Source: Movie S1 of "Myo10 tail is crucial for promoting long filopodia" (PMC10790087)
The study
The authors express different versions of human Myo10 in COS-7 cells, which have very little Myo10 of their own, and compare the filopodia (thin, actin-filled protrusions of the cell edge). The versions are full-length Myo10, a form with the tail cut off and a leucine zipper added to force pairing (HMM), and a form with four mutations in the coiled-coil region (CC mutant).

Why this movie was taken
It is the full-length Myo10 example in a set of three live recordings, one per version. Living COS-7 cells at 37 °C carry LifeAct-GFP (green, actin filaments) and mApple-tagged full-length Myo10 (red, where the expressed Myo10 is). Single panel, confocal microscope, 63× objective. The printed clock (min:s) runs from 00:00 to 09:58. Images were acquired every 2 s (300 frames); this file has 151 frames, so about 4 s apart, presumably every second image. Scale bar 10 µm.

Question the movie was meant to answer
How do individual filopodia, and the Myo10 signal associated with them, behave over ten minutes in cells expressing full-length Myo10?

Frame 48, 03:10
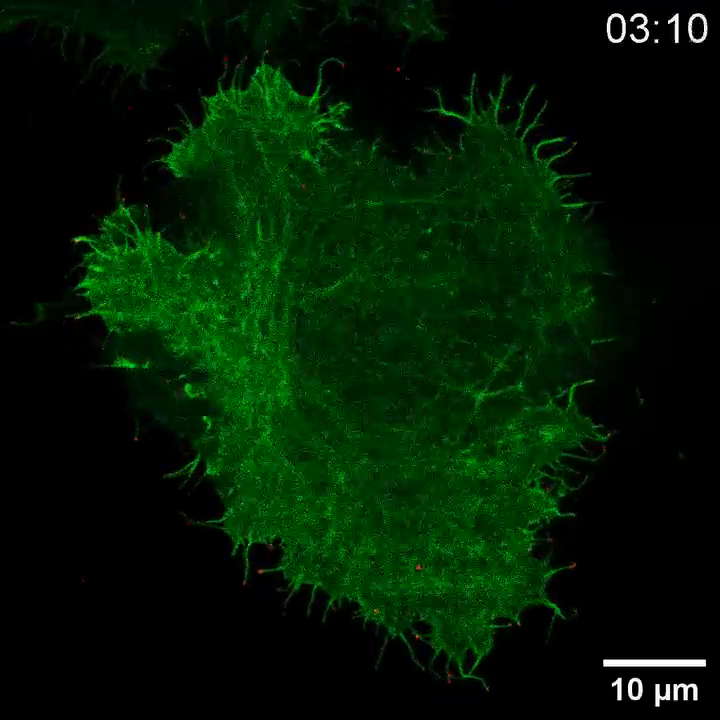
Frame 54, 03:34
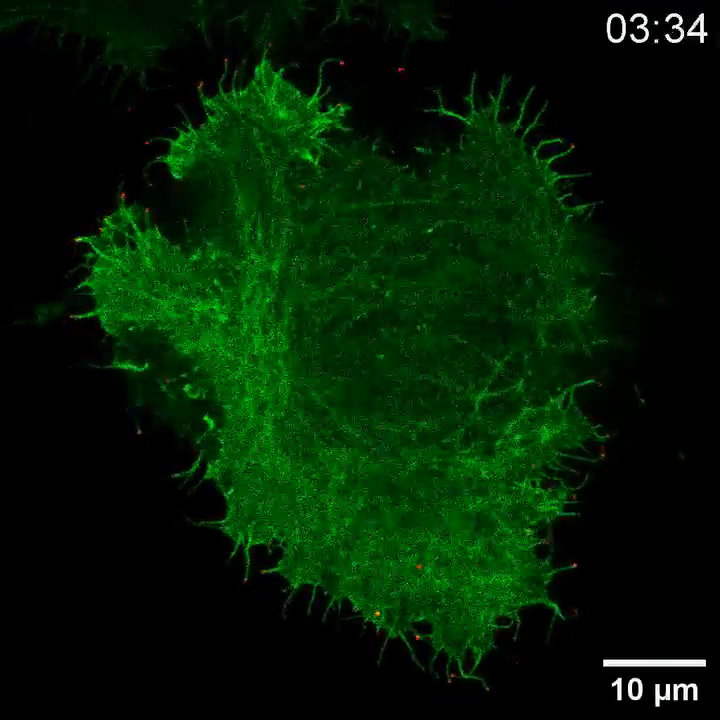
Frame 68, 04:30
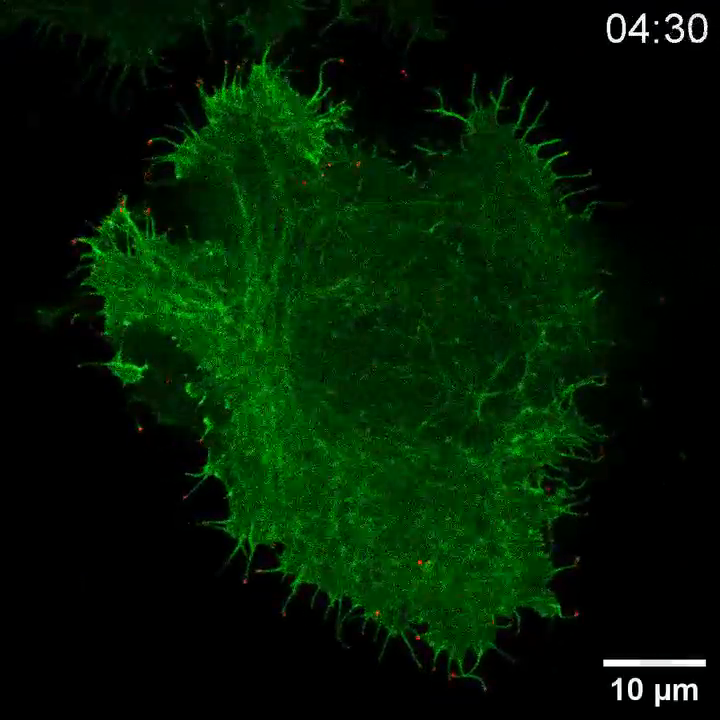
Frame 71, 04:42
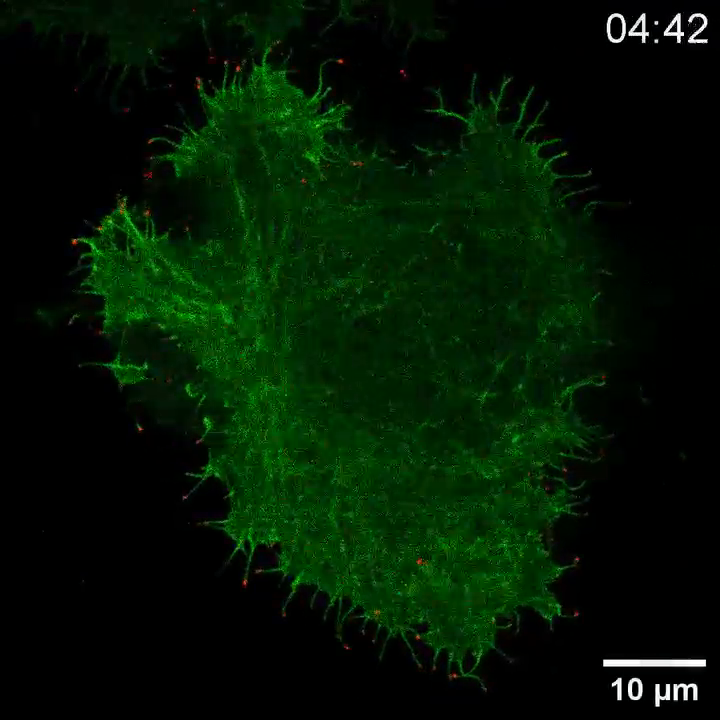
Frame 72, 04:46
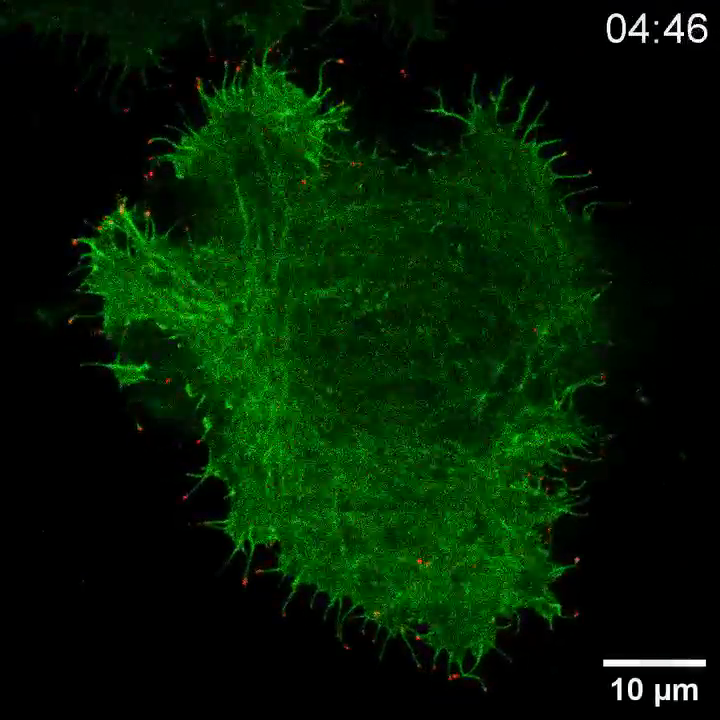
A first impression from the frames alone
A Myo10 tip moves cellward, then parks for about six minutes while its shaft is barely detectable. Frames: at 00:00 a visible LifeAct shaft joins this punctum. From about 02:18 to 04:00 it moves roughly 2 µm cellward, about 1 µm per minute. It then stays within about 0.2 µm until 09:58 and remains compact, although its shaft is mostly invisible and neighbouring filopodia extend, retract and swing. A faint curved shaft is seen again near the end. The notes call it an isolated punctum or say it barely moves, and do not describe the move-then-stop sequence. Known: the Myo10 tail can bind integrins, and tip adhesions can anchor filopodia. Inference: the tip may have engaged an adhesion that halted rearward movement, leaving a slack or thin shaft. If so, a stable Myo10 cluster can mark anchorage rather than active elongation. The later bright-capped filopodium also reaches its farthest point about 1-1.5 µm from this spot, which could be chance or a shared adhesive site.

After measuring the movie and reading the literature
A filopodium tip retracts, then stays put
The glowing tip of one thin cell protrusion slid about 2 µm back toward the cell and then stayed within about 0.13 µm of one spot for six minutes while the faint shaft behind it swung sideways, as though the tip were held in place; what holds it was not tested.

What this needs and does not have comes first. The proposed cause, integrin adhesion through the Myo10 tail, cannot be tested here: there is no adhesion marker, no focus series, and one cell per construct. I therefore give no verdict on that interpretation.

The movement itself is real. One Myo10 tip at the lower left of the full-length cell moves about 2 µm cellward between frames 35 and 60, mostly in one slide at about 30 nm/s, then stays within 0.13 µm for six minutes. The slide is ordinary retraction; the paper gives 35.9 nm/s for full-length Myo10. Drift and compression do not explain the stop, although the first 100 s of the file are too compressed to trust.

The shaft nearly vanishes at frames 81-91 and can be traced again from about frame 96. Between frames 91-106 and 137-149 the shaft 1.3-1.7 µm behind the tip moves 0.7-0.9 µm sideways, in order through the intermediate windows, while the tip does not move. This is the best evidence that the tip is held by something outside its shaft, most simply the glass. It comes from one event. The slack the first reader inferred is slight, 3-8% at most. A balance of polymerisation and rearward flow is less likely but not excluded, and non-specific sticking is as compatible as integrin adhesion, since the live dishes have no stated matrix coating.

How often does it happen? Automated tracking proposed six move-then-park cases in the full-length cell and one in each other cell. Viewing them leaves two clear tips in the full-length cell and none in the others. Automated long parking was also commoner in the full-length cell (44/140, 4/46 and 12/75 long-lived tracks), but many of these hits are shafts, edges or lone dots, and clear parked tips occur in the coiled-coil mutant. I do not use that comparison as support.

The kind of event is known. The source paper's own full-length kymograph ends in a parked tip, after an extension; its text excludes stalling segments and ties retention to adhesion. The nearest paper I opened, PMC8456781, shows that FERM-deleted Myo10 filopodia are more dynamic and appear unable to attach. What remains is one good example of a tip that stops part-way through retraction while its shaft shifts about it.

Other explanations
(a) Non-specific sticking or snagging on glass or serum protein (about 25%; a sub-case of being held). For: live dishes are glass-bottomed with no stated matrix coating; clear parked tips also occur in the CC cell. Against: nothing in these files. 
(b) Balance of tip polymerisation and rearward flow, no anchor (about 20%). For: the shaft persists and the paper describes stalling segments. Against: the shaft moves sideways about a fixed tip, though by under 1 µm. 
(c) Focus change, or a tip touching an unlabelled neighbour (about 10%). For: one plane, dim veil above. Against: compact punctum, no jump. 
(d) Shed or detached punctum (about 5%). For: shaft almost gone at frames 81-91. Against: shaft before the move and traceable again from frame 96. 
(e) Compression freeze or drift: not supported in the parked phase.

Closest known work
Nearest: PMC8456781 (passages opened). FERM-deleted MYO10 filopodia are more dynamic, seem unable to attach, and mostly lack active integrin at tips. Same idea of tail-dependent tip anchorage; differs in U2-OS cells on fibronectin and in measuring spot lifetime, not position after retraction. 
PMC6345628 (passages opened): filopodia stabilise upon matrix tethering and a tip adhesion; has markers. 
PMC6689027 (passages opened): Myo10 filopodia in COS-7; lifetime tracks myosin IIA at the base. 
PMC5651867 (passage opened): Myo10 tip slows, retracts, extends again; here no new extension follows. 
PMC4167701 (passages opened): filopodial integrin adhesions last over 10 min beside a cycling lamellipodium; no Myo10. 
PMC2910478 (passages opened): substrate anchoring may restrict filopodia. 
The PNAS 2013 paper on retraction controlled by reversible tethering at the tip was seen only as a reference title; a search did not return it. 
Left as new: only this recorded example, a tip stopping part-way through retraction with the shaft shifting about it.

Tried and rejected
Codec freeze and drift. Fixed off-cell dots as references: too dim or confused with real tips. Veil edge by threshold: too erratic. Strong slack: contour/chord at most 1.08. Construct comparison: first run gave six, one and one move-then-park hits and 44/140 v 4/46 v 12/75 parked tracks; viewing the hits left 2, 0 and 0 clear move-then-park tips and showed many parked hits that are not tips, so it is withdrawn as evidence for the tail. Shared adhesive site with the neighbour: one coincidence, not testable.

